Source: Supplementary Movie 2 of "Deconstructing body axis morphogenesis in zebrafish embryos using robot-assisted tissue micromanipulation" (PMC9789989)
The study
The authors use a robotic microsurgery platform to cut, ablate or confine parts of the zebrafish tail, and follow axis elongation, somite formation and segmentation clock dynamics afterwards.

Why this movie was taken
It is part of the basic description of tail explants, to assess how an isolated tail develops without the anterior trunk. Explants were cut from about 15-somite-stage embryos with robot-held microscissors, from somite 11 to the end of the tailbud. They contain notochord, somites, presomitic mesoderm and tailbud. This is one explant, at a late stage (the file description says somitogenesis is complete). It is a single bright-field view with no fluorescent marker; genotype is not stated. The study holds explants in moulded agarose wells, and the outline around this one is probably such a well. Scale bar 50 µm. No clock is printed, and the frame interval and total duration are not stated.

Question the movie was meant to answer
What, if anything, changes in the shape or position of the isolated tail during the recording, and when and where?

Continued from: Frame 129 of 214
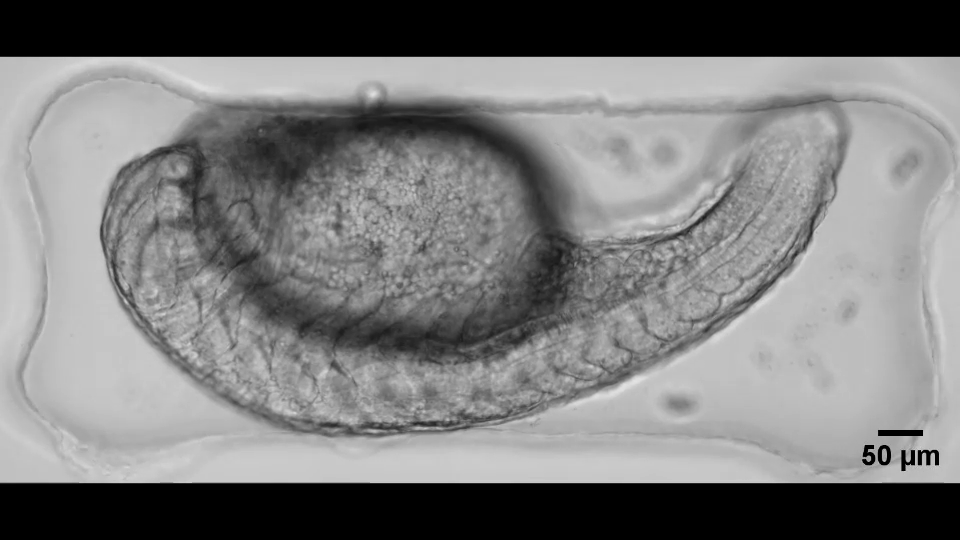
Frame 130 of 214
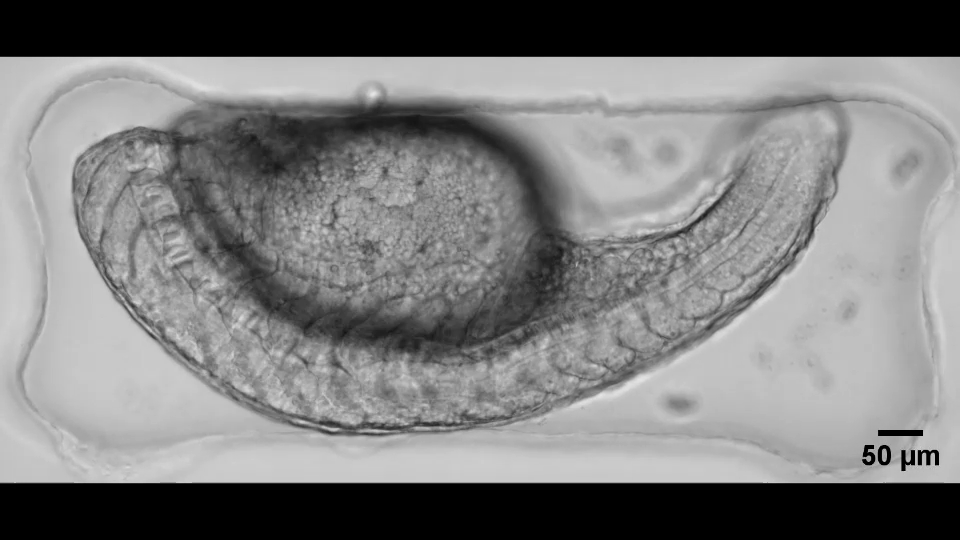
The front of the coil is suddenly half open from one frame to the next, most likely because the anterior muscle that was holding it shortened has relaxed. The sealed cut end lies roughly 30 µm back toward the well wall, having recovered about half of what it lost since frame 92, and the front of the yolk spreads forward with it. The anterior notochord returns to the focal plane with its transverse discs and dorsal border, while the chevrons that crossed it give way mainly to dorsal boundary segments, so the trunk has untilted toward its midline.

The hind somites and tail bend move only a few micrometres, so the slow posterior shift is not released with the front.

The speed of this opening should not be trusted. The cut end was almost motionless just before, and the step shows no acceleration, unlike the pull, which built up over several frames. As at frames 60 and 73, part of the recovery was probably not recorded. Pull, hold and release still form a cycle that muscle explains more simply than growth or settling. A twitch on the opposite side or slipping against the well remains possible, and spinal drive is untested.

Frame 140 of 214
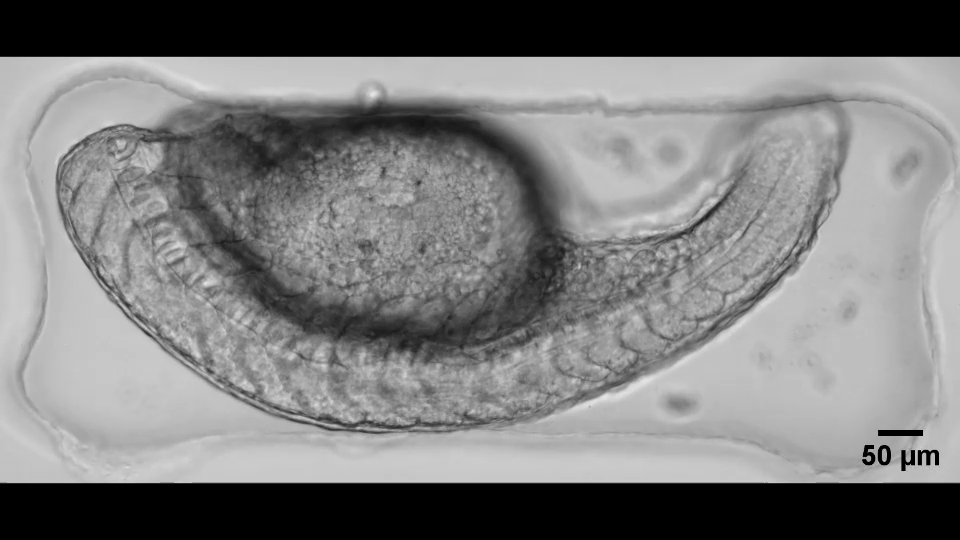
The front of the tail keeps uncoiling as a slowing creep, most likely elastic recoil of the body once the anterior muscle has let go. The sealed cut end moves about 12 µm further toward the well wall, slowing from roughly 2 to 1 µm per frame interval, bringing total recovery to about two thirds of what the coil had taken. The anterior trunk also untilts: the notochord's large front vacuoles and the discs behind them come into focus as a nearly continuous column with a sharp dorsal sheath edge, while the yolk front spreads forward. The hind somites and tail bend move back outward by only a few micrometres.

The front does not fall back, so a brief twitch on the opposite side, which I had left open, now looks less likely than relaxation. The pressurised notochord and its sheath probably act as the spring, with soft tissue, fluid or friction against the well slowing it. As in the first bend, the visible recovery is several times slower than the pull, which suits active shortening followed by passive straightening.

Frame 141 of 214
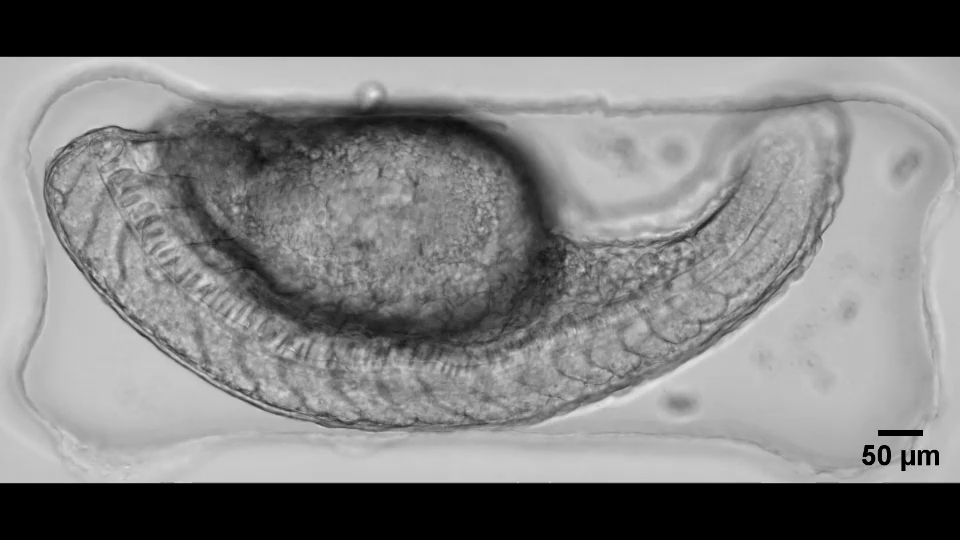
The front of the tail is again further open after a single frame interval, continuing the same recovery. The sealed cut end lies about 15 µm further outward, near the well wall, having recovered close to nine tenths of what the coil had taken since frame 92. The body also untilts toward its midline: the notochord discs and dorsal sheath edge now form a sharp, nearly continuous column from the front to beneath the mid-yolk, while the anterior myotome boundaries remain clear mainly dorsal to it.

The recovery now reaches further back. The mid-axis discs return to focus, the yolk texture changes as a different layer enters the plane, and the tail has shifted about 6 µm outward and dorsally, probably carried passively.

The creep was slowing to about 1 µm per interval before this step, so a sudden burst of recoil is not expected. Because the step only extends the existing motion along the whole axis, a further gap in the recording is the simplest reading. Muscle relaxing in stages or stepwise slipping against the well would look alike here, so staged release cannot be claimed from it.

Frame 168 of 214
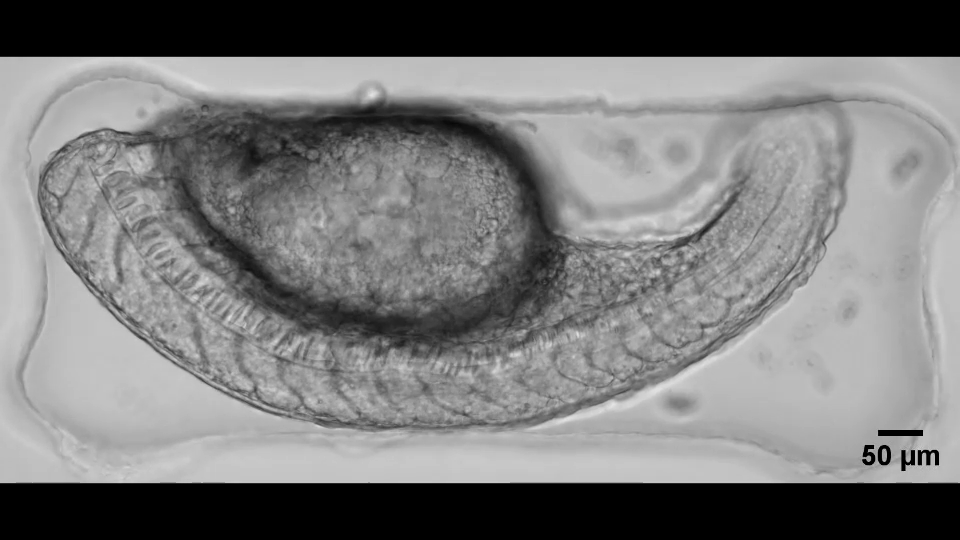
The explant uncoils the rest of the way and comes to rest, most likely because its muscle tension has gone and the elastic notochord and surrounding tissue are straightening the body. The sealed cut end creeps only about 6 µm further outward, mostly before frame 155, then nearly stops near the well wall, with no new jump or pull.

Large front vacuoles and the disc stack beneath the yolk now lie in one focal plane, and fine discs can be followed further behind the yolk, so untilting has spread posteriorly. Loose cells also reappear near the yolk front. The hind tail swings back as a unit, by about 6 µm outward and dorsally: its somites keep their rounded borders and spacing and move together with the fin fold, as expected of a part carried by the trunk rather than of segments changing length.

This return toward the opening posture makes the coil largely reversible, favouring contraction and relaxation over growth or lasting remodelling. The wall could still be limiting the final straightening, and what triggers the muscle remains unknown.

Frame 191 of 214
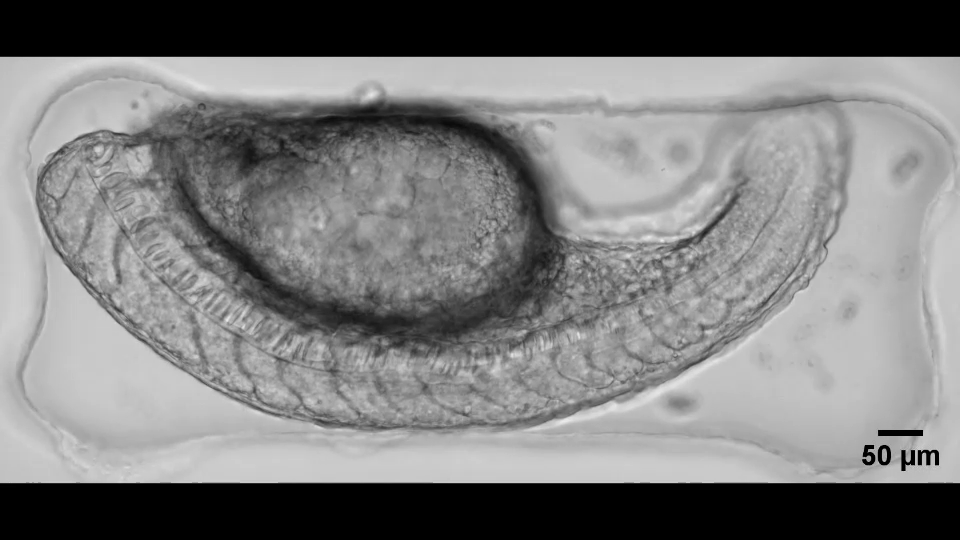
The tail is resting again, with only residual settling after the coil. The sealed cut end eases outward by perhaps 2 µm, while the front notochord vacuoles, the discs beneath the yolk, the chevron boundaries and the tail bend keep their shape and place. No segment shortens and no jump interrupts the interval, so there is no sign of new muscle activity in this plane.

Over the mid-yolk, fine creases and rounded outlines become slightly crisper, and loose material behind the yolk comes into view. The yolk surface or its covering skin is probably still tilting slightly as the body relaxes, since nothing suggests that the yolk is being remodelled.

Quiet before, between and after the two bends makes the movement look episodic, as expected of intermittent muscle activation rather than steady growth, although two events cannot establish a rhythm. The unchanged vacuoles and somites also show that any growth is too slow to detect here.

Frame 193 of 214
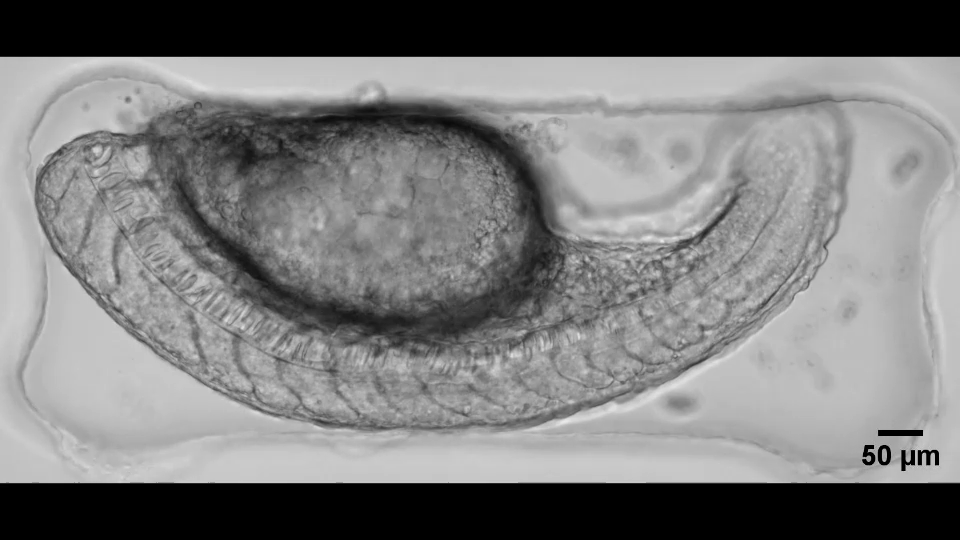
The explant itself hardly changes and stays at rest; what shifts between frames 192 and 193 is mainly its surroundings. Loose cells behind the yolk lie roughly 10 µm further tailward and those ahead of it have moved outward. Over the mid-yolk, cell-like outlines, probably covering skin, look crisper and shift by a micrometre or two at most. The sealed cut end eases outward by about 1–2 µm, while the notochord discs, chevrons, hind somites and tail bend stay in place and in focus. No segment shortens.

A twitch this small would not be expected to push loose material so much further than the body moved. A free particle in the fluid behind the yolk had been drifting tailward steadily, and it advances by about 10 µm here, as much as in the previous dozen or so frames. The simplest reading is that the recording skips some time while fluid and loose cells kept drifting and the body settled a little more. This supports the same reading of the earlier jumps, in which the body was also moving before and after.

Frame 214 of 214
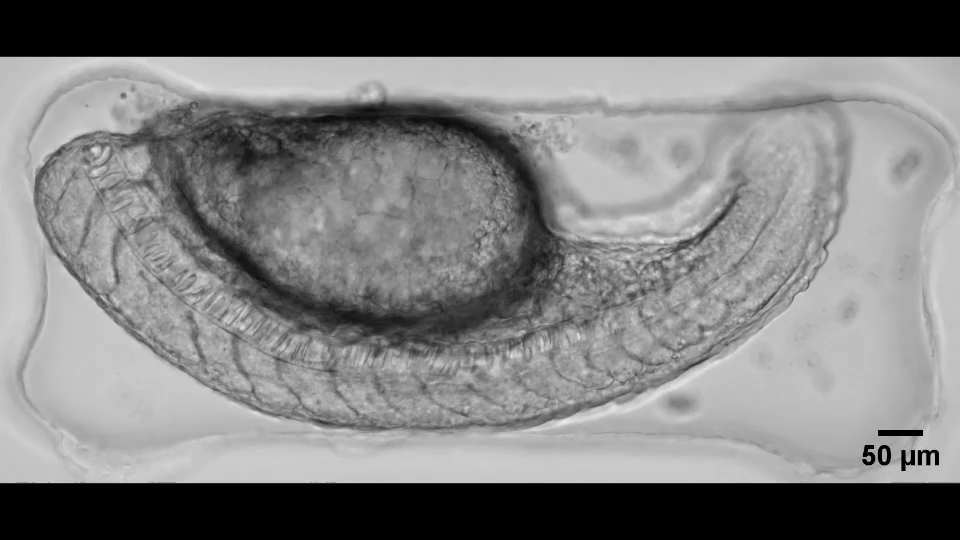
The explant stays at rest to the end of the recording, with no new pull or release. The sealed cut end eases outward by about 2 µm at most, while the vacuoles, notochord discs, myotome boundaries and tail bend hold their place. Creases over the mid-yolk soften slightly and loose cells behind it become a little crisper, so the yolk side is probably still settling by a few micrometres or less.

Over the whole movie, then, this isolated tail changes posture rather than form: its trunk bends twice, the second time deeply enough to draw in the hind tail, and reopens each time, with no detectable growth or new segments. A quick pull, a hold and a slower return make muscle contraction the best explanation, so the tissue probably needs neither head nor anterior trunk to move. In intact embryos one class of pacemaker neurons lies only in the rostral spinal cord (PMC4179717), which a tail cut at somite 11 may lack. Neurons further back, or the muscle itself, might then start the bend. Bright field cannot settle this, nor how far the well shapes the return.

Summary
This isolated tail combines a flexible, pressure-stiffened notochord with muscle blocks that can probably bend it; yolk and skin are carried along. Times are frame numbers because no clock is given. The tail rests until about frame 29, then its front bends out of the focal plane, quickly to about frame 40 and ever more slowly to a peak near 54, exposing lateral myotome boundaries. It begins to return by frame 55 and has nearly settled by 92. A second, stronger pull builds from frame 93 and slows by about 101, first at the front and then as far back as mid-yolk. The coil is held and slowly tightened until frame 129, drawing the tail end along. It then reopens and comes to rest by about frame 168. Abrupt steps at frames 60, 73, 130, 141 and 193 probably mark gaps in the recording, because each continues a slow motion already under way or shifts loose particles more than the body. One-sided muscle contraction and slower elastic recovery explain the movement best, in line with the authors' description of a twitching explant.

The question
The explant changes posture and, slightly, position, but shows no detectable growth or new segments. The anterior trunk moves most, bending in frames 30–54, recovering in 55–92, coiling in 93–129 and reopening in 130–168. In the second coil the cut end is pulled about 70 µm. The hind tail moves less and later, mainly after frame 98. Comparing frames 1 and 214, the general form is restored, but the cut end, yolk and tail all lie roughly 11–16 µm further toward the cut-end side, so the body has shifted rather than lengthened. The movie answers when and where clearly, except across the probable gaps. It answers why only partly: contraction is inferred, one view hides out-of-plane motion, and real durations are unknown.

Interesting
First, the trunk can probably contract without the brain. In intact embryos, single coils are one-sided contractions driven by electrically coupled spinal cells, and one pacemaker class lies only in the rostral cord (PMC4179717), which this tail may lack. Contraction is likely; its trigger is unknown. Timed calcium imaging of motor neurons and muscle could test this, with tetrodotoxin blocking neuronal firing and α-bungarotoxin blocking neuromuscular transmission.

Second, each bend begins anteriorly, and the hind tail joins only the stronger one, with little visible shortening of its youngest somites. This could reflect the anterior-to-posterior order of muscle maturation, or passive dragging. I am moderately sure of the sequence, less of its cause. Volumetric imaging with a muscle reporter, plus local muscle ablation, could separate them.

Third, the recorded parts of the return run at about 1–2 µm per frame interval, against about 5–10 during the pulls. The notochord may act as a spring working against soft tissue, fluid or friction with the wall. The contrast is clear in the recorded frames, but the true release speed may be hidden in the gaps. Continuous, time-stamped recording in larger or low-friction wells, immobilised tails bent and released by the robot, and vacuole-defective notochords would test it.

